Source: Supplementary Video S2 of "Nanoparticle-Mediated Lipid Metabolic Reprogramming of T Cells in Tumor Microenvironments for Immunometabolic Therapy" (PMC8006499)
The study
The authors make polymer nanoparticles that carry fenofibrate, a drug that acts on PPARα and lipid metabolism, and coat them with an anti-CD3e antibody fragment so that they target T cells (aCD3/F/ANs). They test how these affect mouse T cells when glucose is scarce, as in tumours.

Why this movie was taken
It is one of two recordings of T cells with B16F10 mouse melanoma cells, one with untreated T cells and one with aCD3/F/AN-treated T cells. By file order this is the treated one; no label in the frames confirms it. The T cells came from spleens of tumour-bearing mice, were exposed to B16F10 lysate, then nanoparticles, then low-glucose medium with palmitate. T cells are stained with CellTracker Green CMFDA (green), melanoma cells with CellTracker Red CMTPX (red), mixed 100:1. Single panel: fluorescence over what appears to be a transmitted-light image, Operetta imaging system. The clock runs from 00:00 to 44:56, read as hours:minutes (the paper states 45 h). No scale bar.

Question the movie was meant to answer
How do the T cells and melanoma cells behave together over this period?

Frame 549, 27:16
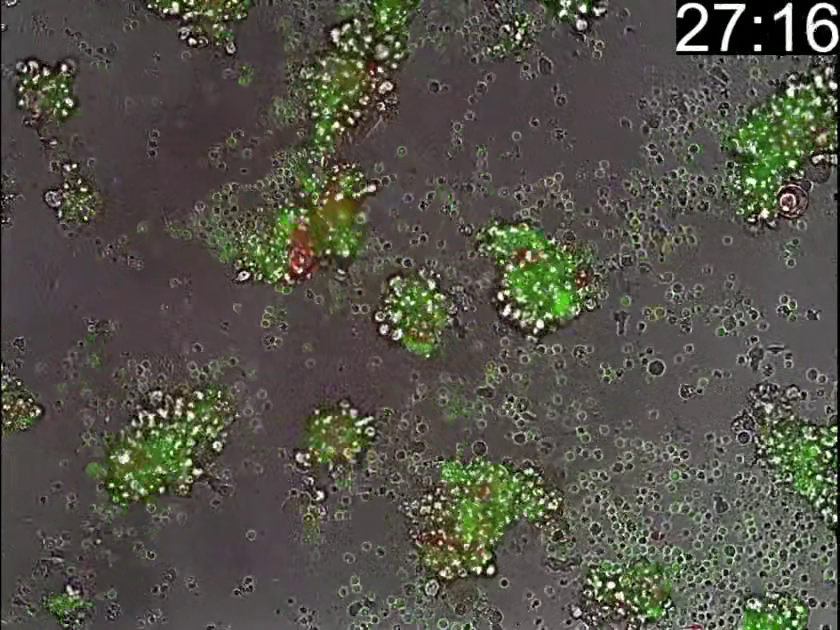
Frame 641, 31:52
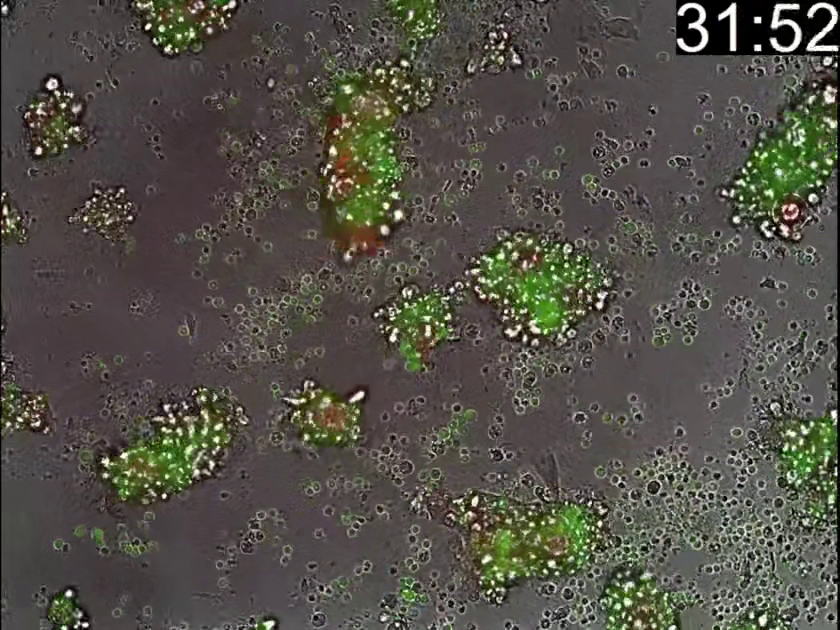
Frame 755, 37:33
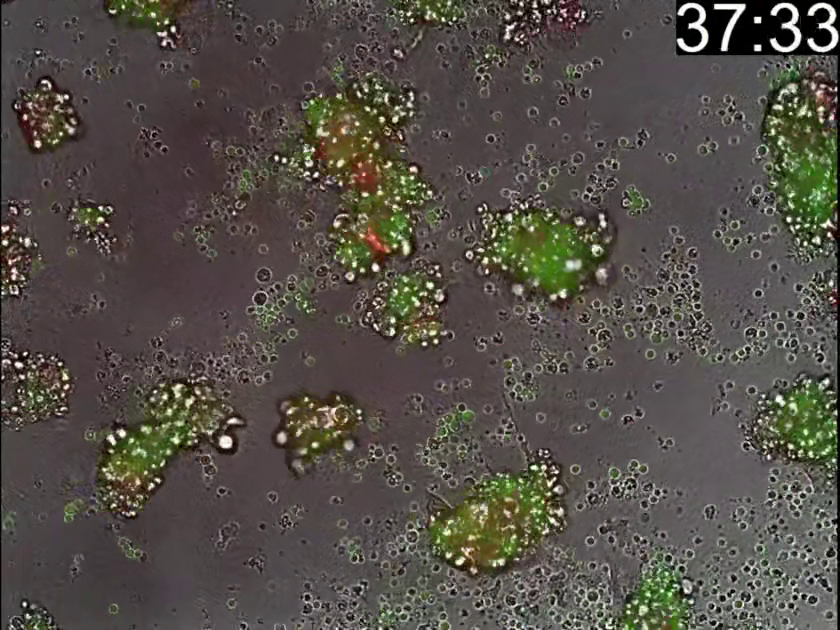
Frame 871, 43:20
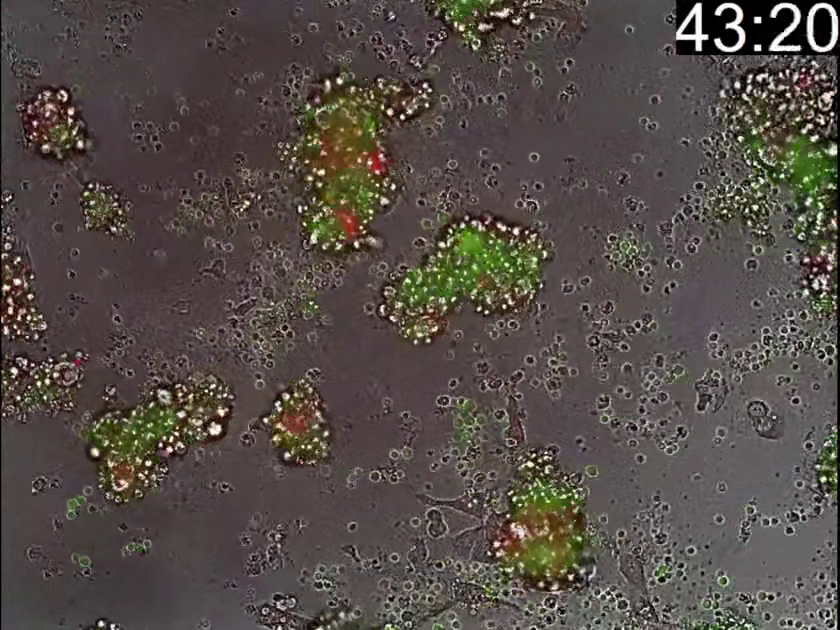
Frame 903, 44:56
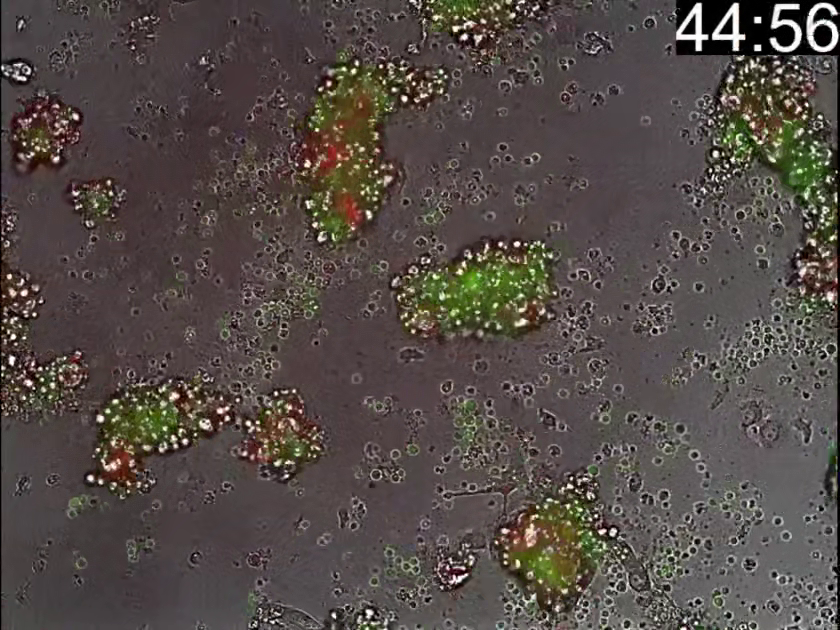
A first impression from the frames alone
CMTPX-channel signal spreads late into T cell-sized bodies, including a cluster descended from a rosette with no evident tumour cell. Seen: the upper-left cluster was a rosette without an evident melanoma cell at 09:28. It later ran together with a neighbour carrying some CMTPX, and it shows many small CMTPX-channel bodies from about 34:40 to the end. The upper-right mass gains similar signal by 38:26 to 43:20, while free cells change much less. No dye was added, so the signal must be redistributed, generated or unmasked. Established: lymphocytes can take membrane and cytoplasm from targets, and dying cells can autofluoresce. Inference: T cells may be taking up tumour fragments, or aggregated T cells may be dying. Fading CMFDA and display scaling could also make constant signal more visible. The notes report no such rise in the companion recording.

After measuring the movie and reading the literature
Late reddening of T-cell clumps: green fades most
Immune-cell clumps look redder late in the film with a large loss of green in all five clumps measured and a smaller rise in red in four, and the clump said to hold no tumour cell formed around one in the first half hour.

Treated mouse T cells gather on melanoma cells within the first half hour and build clumps that merge over 45 h. The first reader saw some clumps fill with small red bodies after about 32 h, including one thought to have had no tumour cell, and suggested uptake of tumour label or dying T cells.

What cannot be tested comes first: there are no raw channels, no unstained-tumour control and no viability dye. The companion movie is not a usable control, since its own labelled melanoma cells lose their displayed red within about 5 h.

The reddish look is real in 5 of 5 clumps measured; the red-dominant fraction of the upper-left clump goes from 0.003 to 0.70. Two changes produce it. Green excess falls in 5 of 5 clumps, by 13 to 30 units. Red excess rises in 4 of 5, by 5 to 6 units, and falls in the upper-right mass. That rise goes against my first reading of constant red. When only green is faded in 13-17 h frames, more pixels turn red-dominant than when only red is changed, in 4 of 5 clumps. From 28-32 h that holds in only 3 of 5, and in no clump does green loss alone reach the late value. So green loss is the largest single change, not the whole story. Aggregate-wide mean red and total red over the frame are flat, which fits compaction or redistribution as well as constant signal.

The key premise fails for the one clump it concerned. The upper-left rosette formed around a red melanoma cell, visible in frame 1, surrounded by frame 9 and seen until about frame 29-37. The rosette can be followed by eye to frame 205, with small dark-red patches on the way, though contacts near frames 133-149 leave its identity likely rather than certain. A hidden tumour cell is therefore the simple source of red.

Red was not tied to T cell-sized bodies. Bright bodies were less red than the gaps in 23 of 30 clump-frames, but in only 5 of 10 in the lower-left group, and saturation and compression weaken the test.

The paper says treated T cells attack tumour cells. Fig. 7g shows redder clumps and background at 45 h without comment, and Fig. S9 does not address it. T cell capture of melanoma membrane is known with proper controls, as is CMFDA fading.

Verdict: the colour change is seen; uptake by T cells is untested and unsupported. Fading or rescaled green is the likeliest main contributor, with a small red rise of unknown cause in 4 of 5 clumps.

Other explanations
A. Tumour material stays in, moves within or is partly dispersed in clumps: likely part of the red rise (about 50%). For: founder tumour cell in UL, dark-red patches later, one large red patch, a round inclusion about the size of a melanoma cell at frames 775-865. Against: not followed continuously by colour.
B. T cells take up tumour label (trogocytosis or debris): about 12% as the main cause. For: early contact, red rise in 4 of 5 clumps. Against: bright bodies are not redder than gaps in 23 of 30 clump-frames, total red is flat; flat total red does not exclude redistribution.
C. Autofluorescence of dying T cells: about 12%. For: outer, phase-bright, low-green zones redden. Against: as B; no viability dye.
D. Display or contrast processing: about 35% as a contributor. For: the background R-B differs between movies (about 9 vs 1) and rises 7.0 -> 9.9 in this one; dark phase halos make a constant pedestal look redder. Untestable without raw files.
E. Clump compaction or thickening: about 40% as a contributor to the red rise. For: the rise is shared by 4 of 5 clumps while total red is flat. Against: green does not rise with it.
F. CMFDA bleed-through as the late cause: unlikely, as green falls while red rises or holds.

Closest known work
PMC4324967 (nearest; opened in passages): melanoma-specific human CTLs capture melanoma membrane and pass it to other T cells, secondary transfer within minutes. Same: T cells with melanoma. Differs: membrane dyes, sorting, flow and non-cognate controls; fast kinetics, not a change over a day in whole clumps.
PMC6593614 (opened in passages): CMFDA signal in mesenchymal stem cells falls 69% over 7 days. Same: CMFDA fades. Differs: cell type, pace, no red partner.
PMC7669268 (opened in passages): CTLs swarm onto cognate tumour targets. Differs: no dye redistribution in the passages read.
PMC6143661 (opening only): LFA-1/ICAM-1 T cell aggregates in melanoma.
PMC9057587, PMC8231098 (openings only): T cell trogocytosis.
Left as new: only an unexplained small red rise in 4 of 5 clumps of one display-rendered movie.

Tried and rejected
My first claim that local red is roughly constant: withdrawn, because with a frame-wide background it rises in 4 of 5 clumps. The first counterfactual scaled raw R-B and G-B with background included and gave larger effects of green alone (UL 0.34); replaced by a check, which separates clump excess from background. Its 22-27 h UL values were NaN. R-G as a measure of red: rejected, as green loss alone moves it. Companion movie as control: rejected. Upper-right local-background values after frame 870: rejected, n = 3. Body-scale correlation of brightness with red: weak and mostly negative, limited by saturation and chroma compression.

